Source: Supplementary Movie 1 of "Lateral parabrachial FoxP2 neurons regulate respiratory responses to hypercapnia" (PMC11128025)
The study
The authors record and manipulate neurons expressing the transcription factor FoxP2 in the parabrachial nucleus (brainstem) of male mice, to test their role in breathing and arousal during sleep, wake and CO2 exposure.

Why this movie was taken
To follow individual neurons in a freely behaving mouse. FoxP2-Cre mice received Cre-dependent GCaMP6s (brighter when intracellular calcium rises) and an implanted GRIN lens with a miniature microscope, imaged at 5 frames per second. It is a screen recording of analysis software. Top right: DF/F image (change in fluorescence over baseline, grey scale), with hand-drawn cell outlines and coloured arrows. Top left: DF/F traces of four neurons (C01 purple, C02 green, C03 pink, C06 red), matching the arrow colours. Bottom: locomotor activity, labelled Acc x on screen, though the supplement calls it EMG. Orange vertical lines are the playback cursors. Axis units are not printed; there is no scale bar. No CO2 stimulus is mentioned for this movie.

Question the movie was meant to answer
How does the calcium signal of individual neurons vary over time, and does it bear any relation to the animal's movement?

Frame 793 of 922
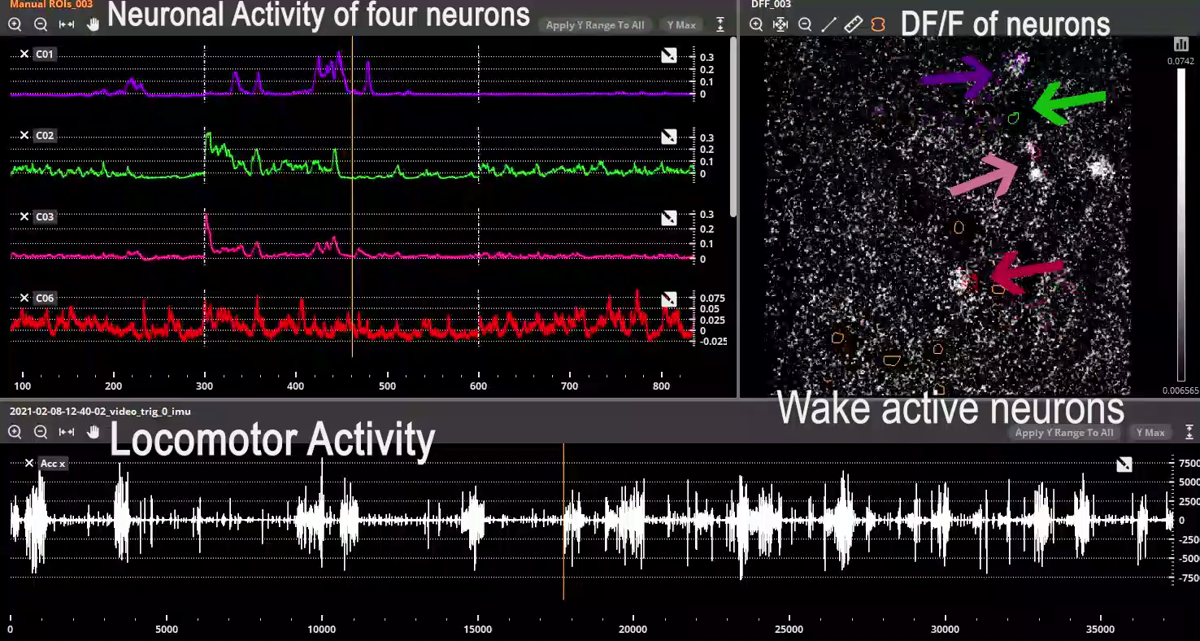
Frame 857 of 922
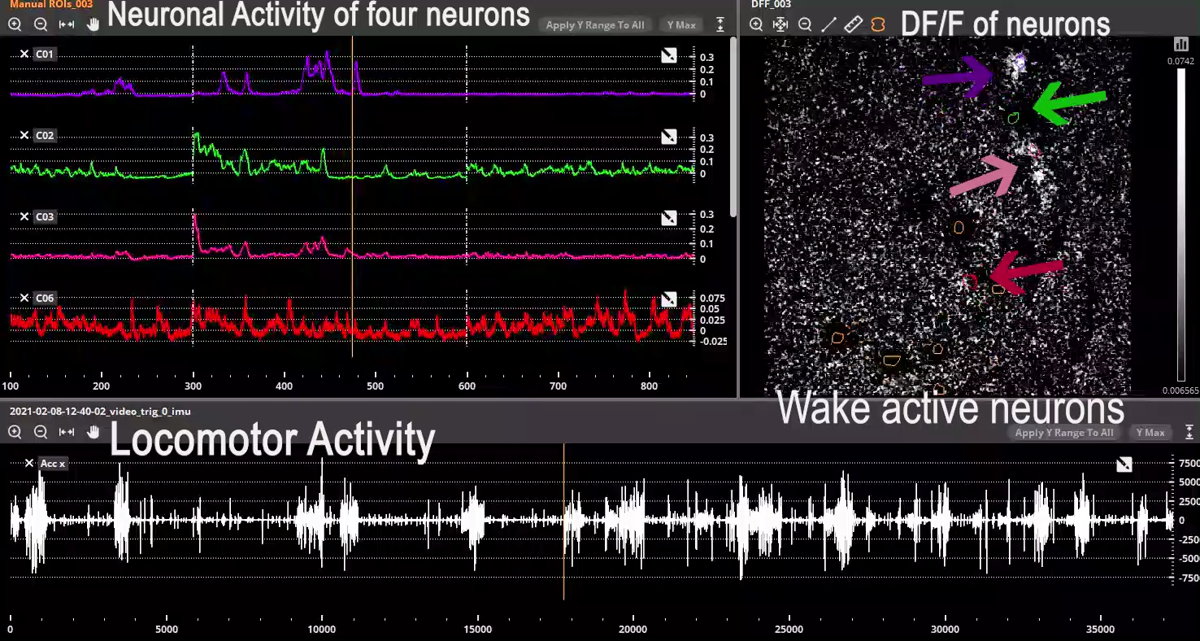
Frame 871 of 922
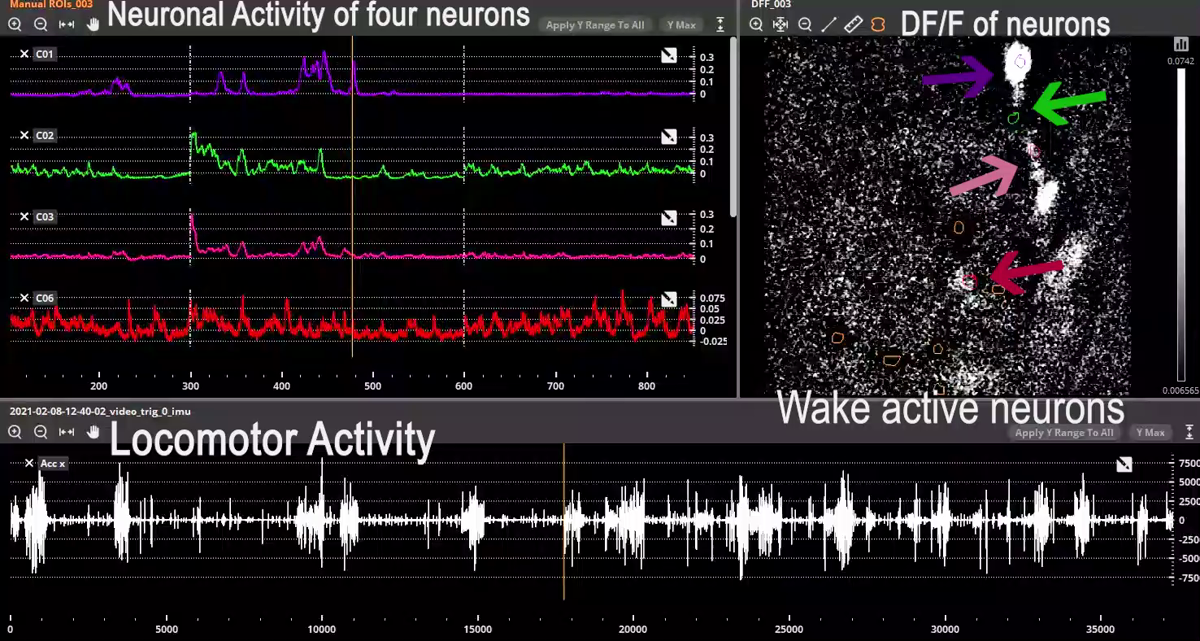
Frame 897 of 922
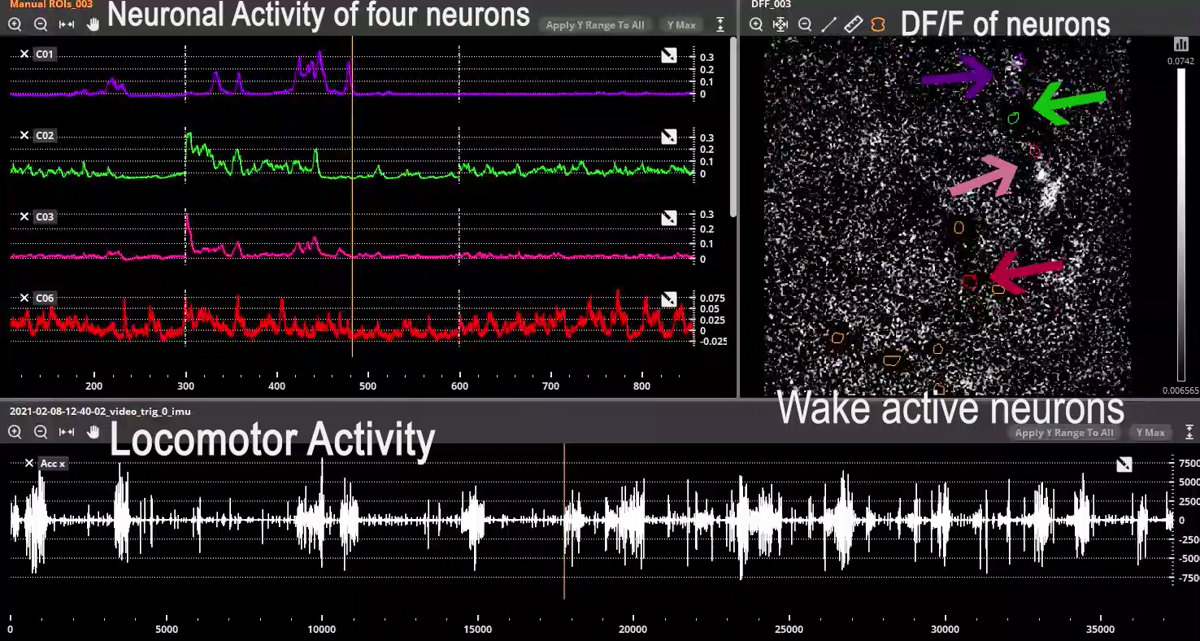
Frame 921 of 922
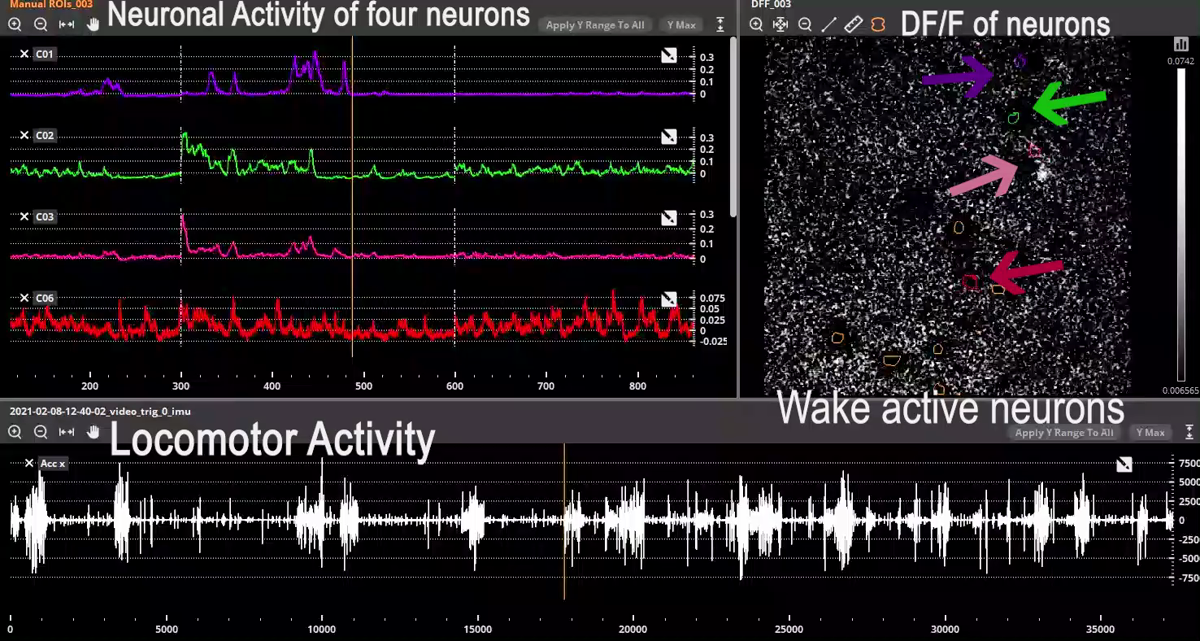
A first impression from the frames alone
C01 and C03 appear to go quiet as a locomotor burst begins, rather than firing with it. Seen: the large C01 and C03 events fall in the low-movement stretch. At the last frame the locomotor cursor is at the leading edge of a burst, and the C01 and C03 traces ahead are nearly flat up to the next dashed line, roughly 115 axis units later. If the time bases match and the burst continues, these 'wake active' neurons are less active during movement than before it. Inference: they may track quiet wake, a sleep-to-wake transition or respiratory drive instead of locomotion. At this zoom, timing is uncertain by about half a minute.

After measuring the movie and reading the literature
Two sparse neurons show no clear movement link
In a clip captioned as showing brainstem neurons active during movement, four of five calcium events in one neuron came while the mouse was nearly still, but that is just what chance predicts, so the clip shows no clear link to movement in either direction for the two neurons in question.

Tests first. Deciding whether these neurons relate to movement needs averages over many movement onsets and sleep scoring. Neither can be run: the imaged time holds one large burst onset, and no EEG, EMG or breathing trace accompanies the clip.

The first reader saw C01 and C03 go quiet as a burst of movement began. As a description this is largely right. Both axes are in seconds and advance together. The mouse was imaged for five minutes each hour, so the dashed lines join files about an hour apart. A check against Movie 2's zoomed accelerometer shows that the overview detects small blips, to about one 32-s pixel. While the movie plays the animal barely moves (envelope 1-9 px), and a burst follows (28-46 px). C01 falls from a mean of 0.065 to 0.003, and C03 from 0.048 to 0.018.

As an interpretation it fails. Burst-sized movement fills about 20% of imaged time. Four of five C01 event peaks lie outside it, which is the number chance predicts. For C03, two of seven lie inside, against 1.4 expected. Circular-shift tests give 0.53-0.63, and the pooled C01 correlation is -0.15, p=0.49. Windows as quiet as the post-burst one are common, 31-53% depending on cell and measure. C01's last event may fall on burst onset, and C02 and C03 share a small event inside the burst.

Nor do C01 bouts reliably end when movement starts: three of nine endings do, across Movies 1 and 2 and Supplementary Fig. 3f and 3h. One cell the reader did not name, C06, has none of 17 event peaks in burst-sized movement (3.3 expected), and C02 one of 17. This rests mainly on one burst and weakens at another clock offset, so it is only a lead.

The best account is sparse, irregular firing with no detectable tie to burst-sized movement in these two cells, in three files from one mouse. Quiet wake, REM and breathing remain untested.

The paper largely contains this. Its legend says single-cell peaks 'did not align as precisely' with movement, Supplementary Fig. 3f plots C1 flat through large EMG bursts, and a referee said the relation was 'not obvious'. What is left is a caution about a caption: this clip, offered as activity during movement, shows most of its peaks at low accelerometer amplitude.

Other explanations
(a) Pre-burst REM sleep or drowsiness, then awakening: about 20%. For: pre-burst accelerometer level is about that of the REM-labelled clip; SFig 5a shows population signal high in REM, peaking at waking, then falling. Against: authors label the clip wake; no EEG.
(b) Movement suppression of C01 or C03: about 5%. Shift tests do not support it.
(c) Cells track movement and clocks are misaligned: about 5%. Movie 2 limits the error to about one pixel; events at 327-457 s cannot be moved onto the burst.
(d) Defocus, motion or baseline artefact: about 5%. C01 baseline stays near zero, and C02/C03 still respond at 507-513 s.
A different lead, for cells the finding did not name: C06 has 0 of 17 event peaks in burst-sized movement (3.3 expected; 1 of 17 at +4 s) and C02 has 1 of 17 (3 of 17 at +4 s). Shift p is below 0.01 for both at the calibrated offsets, but 0.03 (C06) and 0.14 (C02) at +4 s. It is post hoc, rests mainly on one burst, and C02 was already below zero from about 445 s, before the burst.

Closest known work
Nearest: PMC11128025 (source, opened). Same cells; already plots and admits loose single-cell alignment to movement. Left as new: only that this clip's accelerometer is low during most displayed peaks, a point about a caption.
PMC10907243 (opened in passages): parabrachial NPS neurons are wake- and REM-active by photometry, with fluctuations within states; different cell type, population signal.
PMC4773416 (opened in passages): miniscope imaging in the dorsal pons; GABA cells have large transients in wake, especially at high EMG, many glutamatergic cells are REM-max; neighbouring nuclei.
PMC9944916 (opened in passages): Tac1 parabrachial neurons drive rapid breathing in awake mice; relevant only to a breathing reading.
PMC10187408 (preprint of the source; word search inside found no match). Searches: checks.

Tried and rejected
Reading the trace blocks as continuous: rejected, hourly files. Gross misalignment: rejected. Inverse relation of C01 or C03 to movement: not supported. My earlier wording that events without movement are telling: withdrawn, since 4 of 5 is the chance count. Within-file Spearman values in a check (C01 -0.46, C02 -0.90, C03 -0.70, C06 -0.95; 9 bins) change with offset and ignore autocorrelation, so their p values are not used. C01 bouts end at movement: 3 of 9 only. Limits: traces are digitised from compressed video; sharp peaks are underestimated; one accelerometer axis; 32 s per pixel; event thresholds (0.03-0.05) chosen by me, and the C02 event at 507-513 s falls below the duration cut.

